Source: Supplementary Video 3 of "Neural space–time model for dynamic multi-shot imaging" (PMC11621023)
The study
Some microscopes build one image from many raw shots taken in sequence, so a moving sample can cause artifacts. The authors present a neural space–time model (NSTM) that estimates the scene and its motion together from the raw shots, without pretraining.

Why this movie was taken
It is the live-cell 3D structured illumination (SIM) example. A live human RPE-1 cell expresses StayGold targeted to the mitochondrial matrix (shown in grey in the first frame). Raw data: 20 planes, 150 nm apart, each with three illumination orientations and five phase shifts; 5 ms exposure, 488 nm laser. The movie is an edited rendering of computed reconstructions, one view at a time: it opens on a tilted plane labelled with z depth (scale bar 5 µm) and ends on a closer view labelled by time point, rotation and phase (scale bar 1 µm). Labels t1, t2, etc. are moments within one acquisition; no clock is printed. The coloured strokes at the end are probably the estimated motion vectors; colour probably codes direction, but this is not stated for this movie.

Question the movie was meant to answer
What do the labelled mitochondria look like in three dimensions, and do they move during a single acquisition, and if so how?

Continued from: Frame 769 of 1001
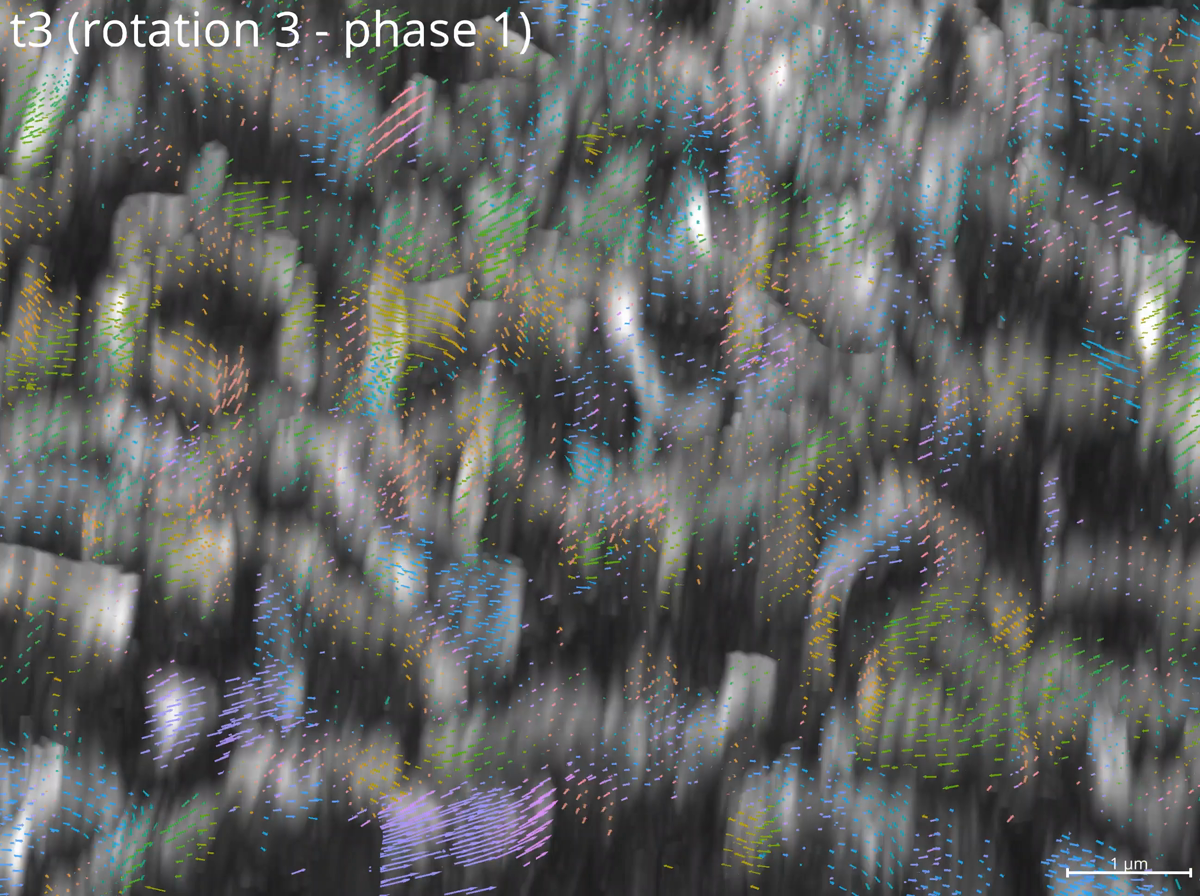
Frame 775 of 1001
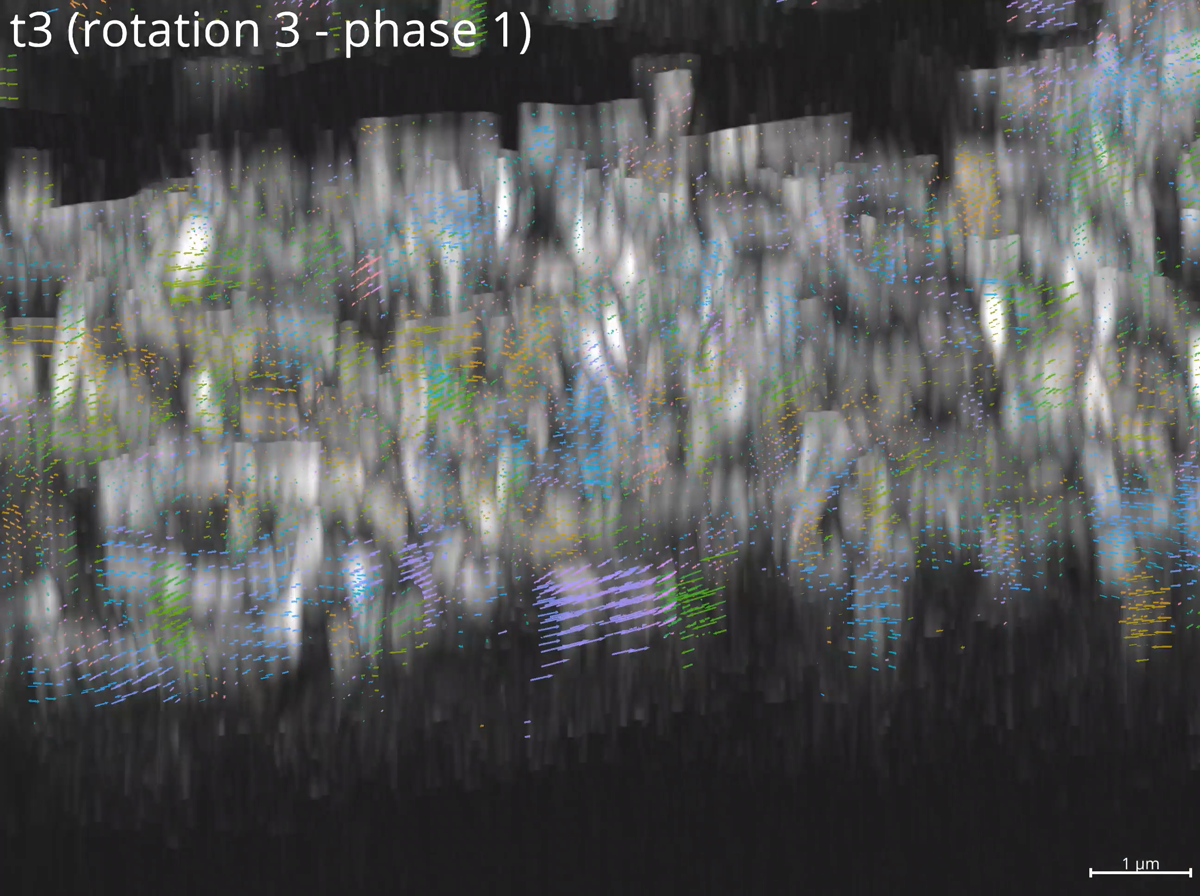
The mitochondria stay at t3; the view approaches edge-on and pulls back, showing the flank as a tilted layer. Many columns now share flat, straight-edged tops, probably where the rendered volume ends. Those mitochondria may continue beyond it, so these edges are not organelle tips.

The roughly 1.4 µm mitochondrion at the near border of the layer keeps parallel strokes of about 0.3 µm across its width, supporting real lateral displacement. The patch beside the compact body has shorter strokes that bunch into a steeper stack as the view turns, but it keeps the same direction code, so these two still appear to shift the same way and one shared local pull remains possible. Farther along, a group about 2 µm wide carries fairly uniform strokes of 0.15–0.2 µm, while the flat-topped mitochondrion projected just above has mostly stubs and a patch between them points elsewhere. Across the flank as a whole, separate local forces on differently tethered mitochondria fit best, although a group at different depths can look like one body from here.

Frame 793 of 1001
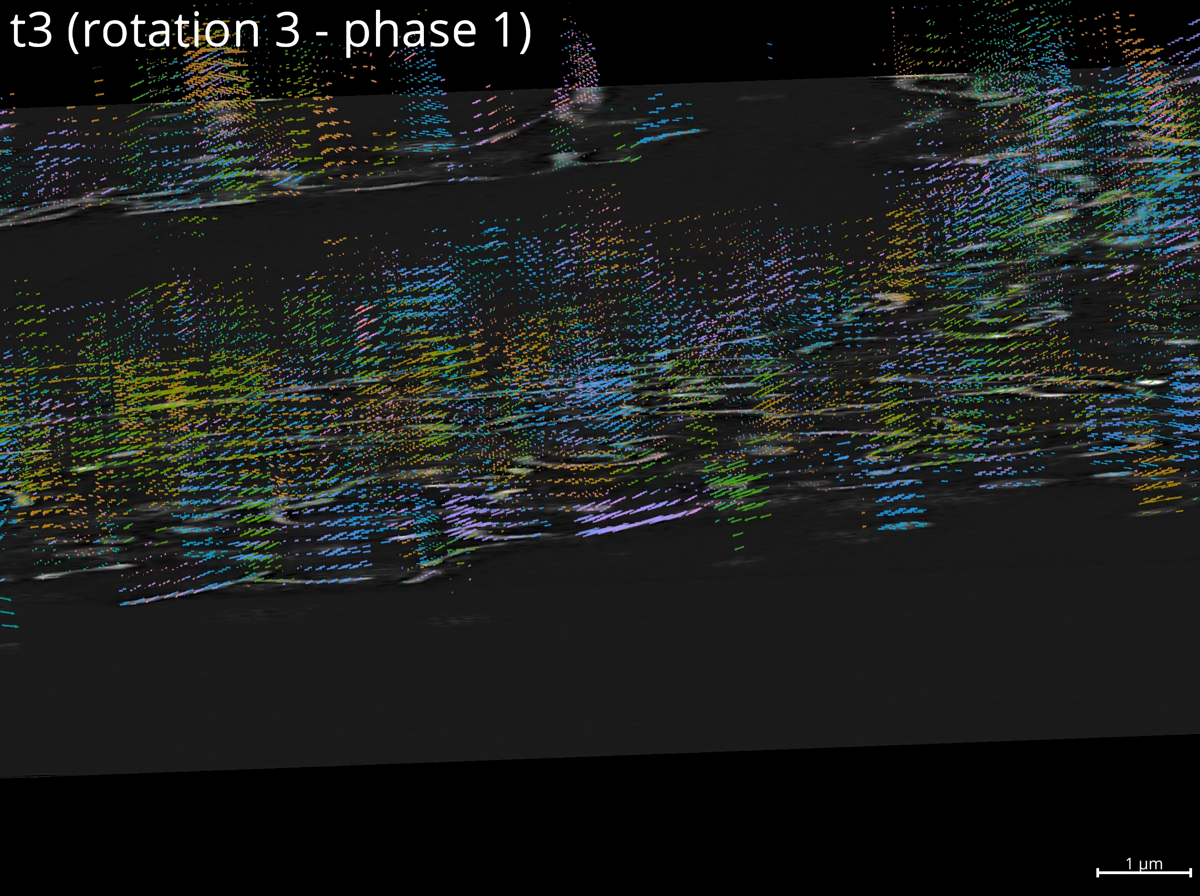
The mitochondria stay at t3. The view turns more edge-on and the rendered volume is cut to a single plane, so the vanishing columns mark a change of display, not loss of organelles. What this adds is the direction of movement. Motion through depth would now stand upright, yet most vectors lie along the layer, and many oblique ones can be explained by lateral motion in this tilted perspective. As estimated, mitochondria in this flank therefore shift mainly sideways, as cytoskeletal forces in a thin, spread cell could produce, though small axial shifts could be missed in SIM or left out of the estimate.

Vectors repeat down columns but differ between neighbouring ones, so each mitochondrion and its axial blur probably shift together. The 1.4 µm mitochondrion at the near margin keeps long, layer-parallel strokes, supporting lateral displacement, and the patch beside the compact body runs nearly parallel to it.

Beyond the probable nuclear gap, the thin mitochondrial chain also carries mixed vectors, so local jostling is not confined to the crowded flank. Few vectors in the gap need not mean a still nucleus, since it is unlabelled.

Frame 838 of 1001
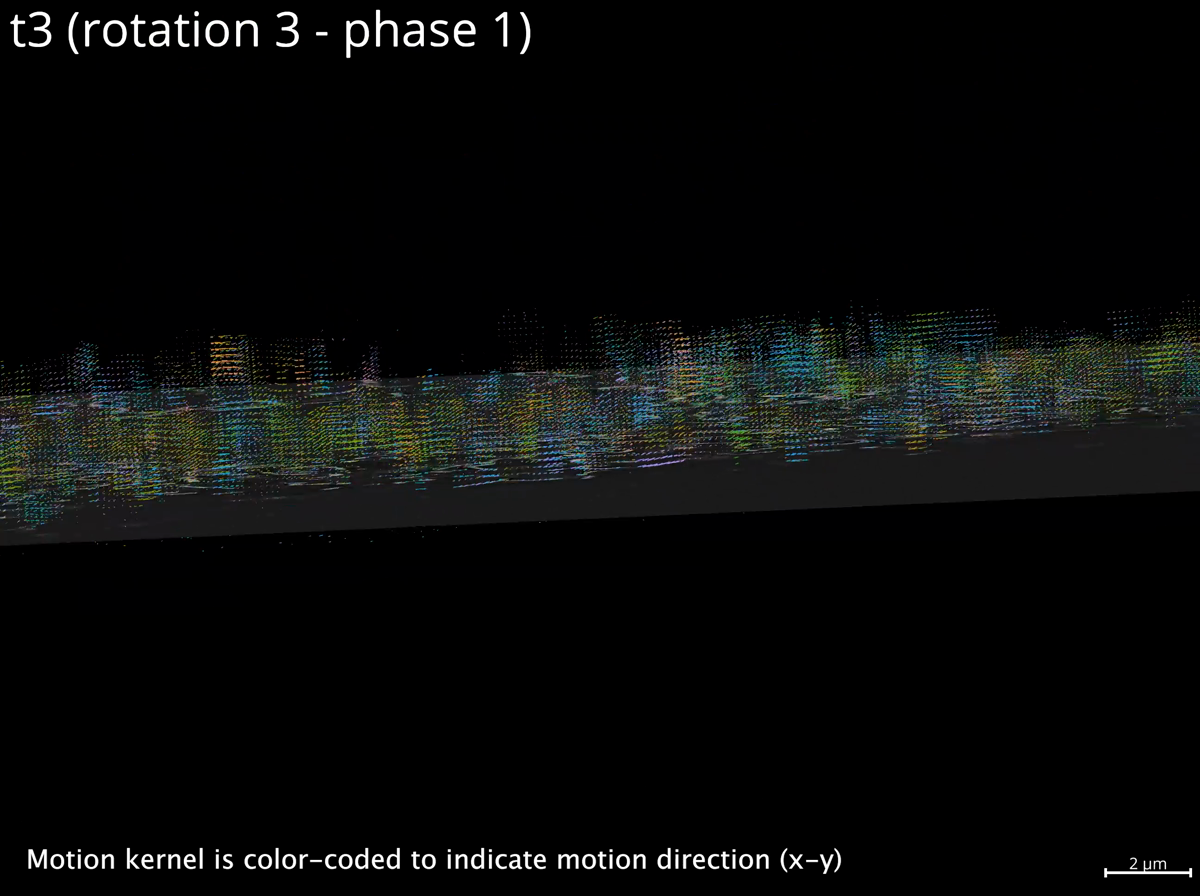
The mitochondria do not advance in time; they stay at t3 while the view pulls back to nearly edge-on. The new caption confirms that the code gives lateral (x–y) direction, so the differently coded patches are mitochondria displaced in different lateral directions. That mosaic runs along the whole visible stretch of the cell, over 20 µm, and no single direction dominates. This is strong evidence against stage drift or one broad cytoplasmic stream, and it fits many local forces, probably from motors, actin and moving ER, acting on separately tethered organelles.

The vectors form a thin layer, but the imaged stack itself spans only 2.85 µm. The fading of matrix signal toward its last planes fits a flat, spread cell better than the layer's thickness does. Uniform direction up a column is expected from one blurred mitochondrion and does not show stacked neighbours moving together.

Vectors still lie along the layer with none clearly upright. If only x–y motion was estimated or drawn, that says nothing about depth, so the predominance of sideways movement stays provisional.

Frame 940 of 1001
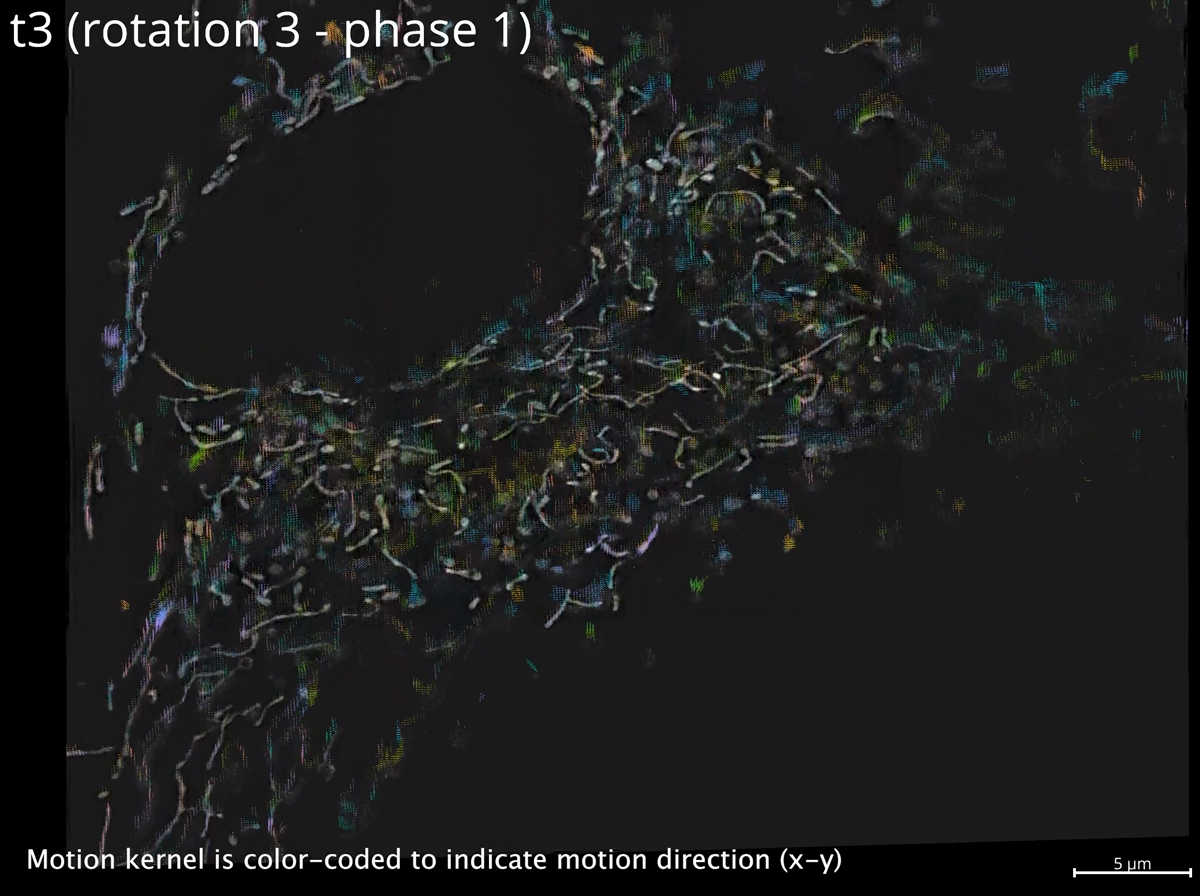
The mitochondria do not advance in time; they stay at t3 while the view passes through edge-on and returns to a face-on survey of the cell, placing the local motion in its cellular context. Estimated movement reaches the crowded flank, the thin chain beyond the nucleus, the extension and the sparse margin. Neighbouring mitochondria on the same side of the nucleus carry different direction codes, so the network is not collectively moving toward or away from the cell centre. In the far margin, the code changes along one curled mitochondrion, which fits bending or rotation, although two touching mitochondria would look alike.

Many long tubules along the nuclear border and in the extension show sparse strokes, perhaps because microtubules or ER hold them, but stroke lengths are hard to compare at this scale. Strokes over apparently empty cytoplasm may belong to mitochondria at other depths, since only one plane is displayed while vectors lie on both sides of it. The void stays nearly stroke-free because the nucleus contains no labelled matrix.

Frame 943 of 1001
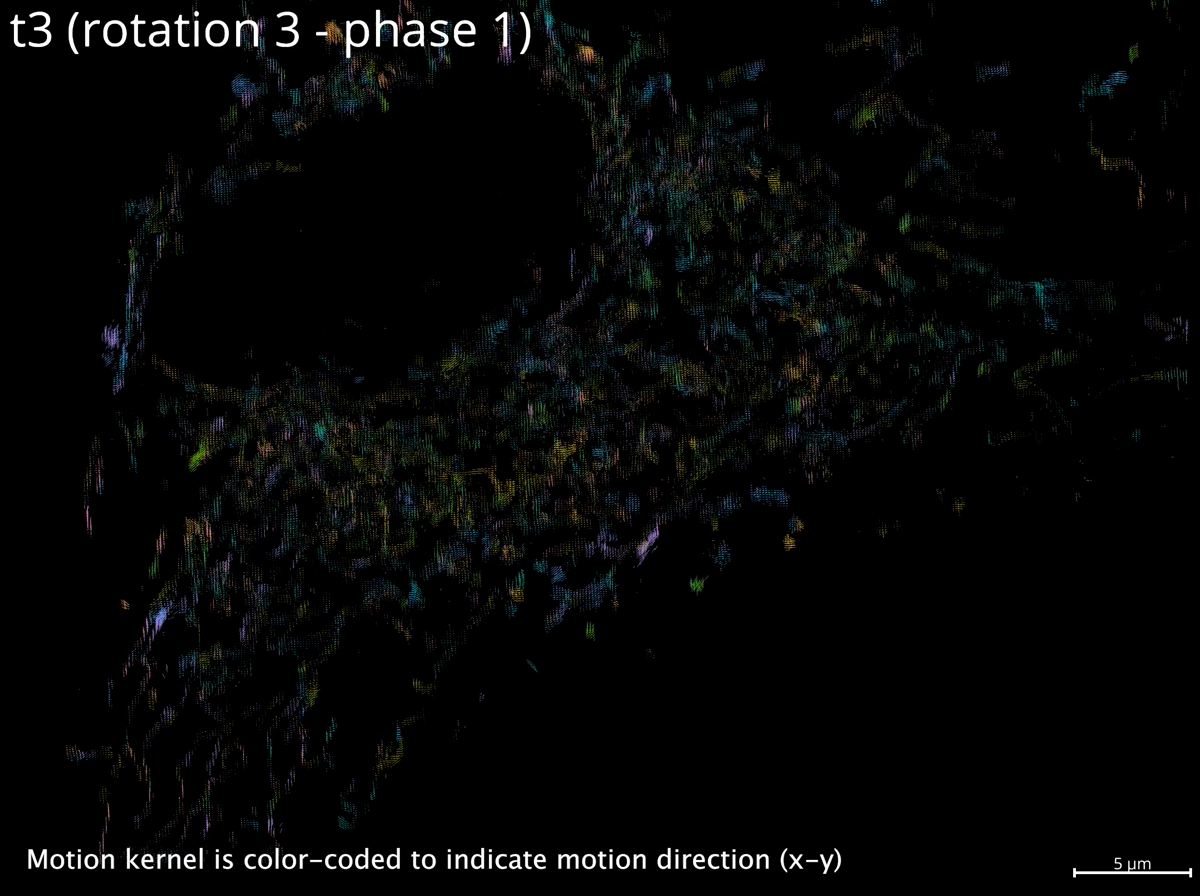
The mitochondria do not advance in time; the label stays at t3, and the grey matrix signal is switched off so that the vectors stand alone. Without the opaque plane, motion at depths it had covered becomes visible, and the crowded flank proves to be filled with small patches of differing direction, nearly edge to edge. This corrects my frame 940 suggestion that long tubules along the nuclear border and in the extension carry few strokes: the plane hid many of them, so their apparent anchoring was partly a display effect.

In the extension, strokes now trace several long tubules. Many share similar direction codes and run roughly along the extension, perhaps reflecting sliding along aligned microtubules or a shared local pull. Strokes stacked in depth could mimic such alignment, so this is not proof of transport.

The nuclear void stays nearly empty even with more depths exposed, supporting few mitochondria above or below the nucleus, provided vectors are drawn only where matrix signal exists.

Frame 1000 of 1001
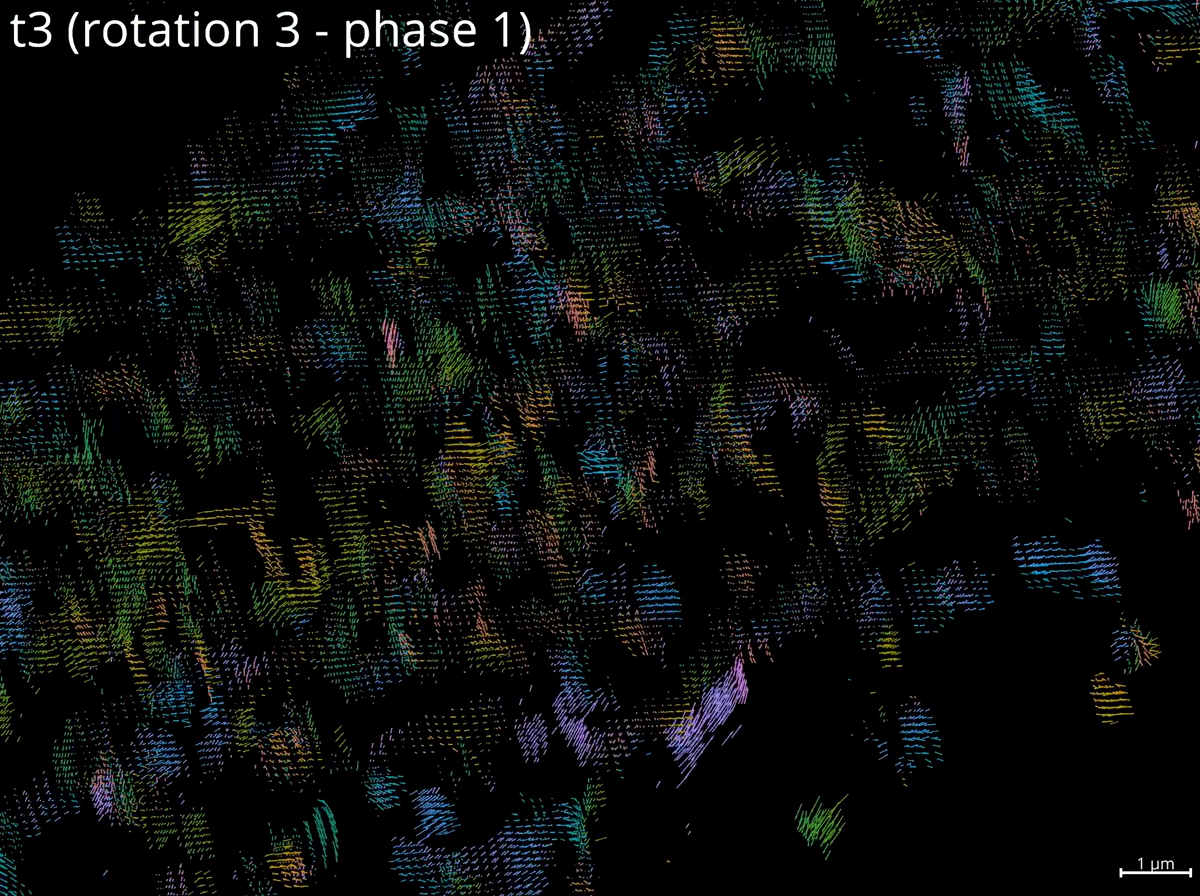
The mitochondria remain at t3 while the view closes in on the crowded flank, where the vectors alone now show the scale of the motion. Direction stays coherent over patches of roughly 0.5–1 µm, about the size of a short mitochondrion or tubule segment, then changes, as expected if separate local forces act on individual organelles.

The longest strokes lie mostly at the loose outer margin. One elongated patch there carries dense strokes of about 0.3–0.4 µm along its own long axis, turning near one tip. This is probably the 1.4 µm mitochondrion whose axis I could not judge edge-on, and it now becomes a strong candidate for motor-driven sliding, though one short step does not show sustained transport. A nearby rod-like patch also has lengthwise strokes, whereas an isolated one has a spreading fan, suggesting rotation or deformation.

Shorter strokes in the packed interior fit crowding or more tethers, but vectors from different depths overlap there. The vectors cannot reveal fission, fusion or which motors act.

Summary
Mitochondria in this living RPE-1 cell form a shallow layer of rods, winding tubules and probable branches around a nearly empty void, probably the nucleus. The depth sweep to 2.85 µm and the view of the whole stack (frames 1–232) show most of them packed on one flank. Many short pieces join into longer tubules, so much of the apparent fragmentation was sectioning.

Within one acquisition, individual mitochondria swing, bend and shift by roughly 0.1–0.5 µm (t1–t3, frames 268–532 and 619–754). No clock is shown; exposures alone put at least 0.5 s between labels if each rotation finished before the next, and the same study's ER recording has rotations 1.8 s apart. Some change direction between intervals, while most connections persist. From frame 754 onward the label stays at t3, so later changes are changes of view. The final vectors form patches of differing direction (frame 1000), which fits many local forces, probably from motors, actin and moving ER, acting on separately tethered organelles. None of these is labelled, and no fission or fusion is established.

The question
The movie answers it partly. It clearly shows the lateral arrangement: a crowded perinuclear network, sparser margins and aligned tubules in an extension (frames 1–232). Matrix signal fades toward the last planes of the 2.85 µm stack, as expected in a flat, spread cell, but axial blur leaves many junctions and overlaps uncertain.

Mitochondria do move during the acquisition, mainly by local pivoting, flexing and short displacements (frames 403, 532, 754), and the mixed directions argue against whole-cell drift (frames 838, 1000). Vectors lie along the cell layer in the edge-on views (frames 793–838), but they are described only as x–y directions, so motion in depth stays unresolved. So does sustained transport, because only three moments are labelled. The vectors come from the same model as the images, so the two agreeing is not independent proof.

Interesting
1. A short tubule swings its free end about 0.4–0.5 µm while its other end stays put (frames 403, 532). It may be anchored by ER or cytoskeleton. I am fairly sure of the pivot and unsure of the anchor. Imaging ER and microtubules together, then depolymerising microtubules or actin, would test it.

2. Dim round bodies, about 0.6–0.8 µm across, lie among the tubules and some shift as units (frames 232, 619). They could be swollen mitochondria or lysosomes holding StayGold or autofluorescent material. I am confident they are a distinct form, but not of their identity. Outer-membrane, membrane-potential and LAMP1 markers, with an unlabelled control cell, would separate these.

3. An elongated mitochondrion at the loose margin carries vectors of 0.3–0.4 µm along its length, while the packed interior has shorter ones (frame 1000). Elsewhere, a tubule's bulbous end probably keeps the same direction in both intervals while its shaft does not (frames 610, 766). These could mean motor-driven sliding or pulling on a tip, with crowding or tethering inside. My confidence is low to moderate. Longer time series with labelled microtubules and kinesin or dynein inhibition would test it.

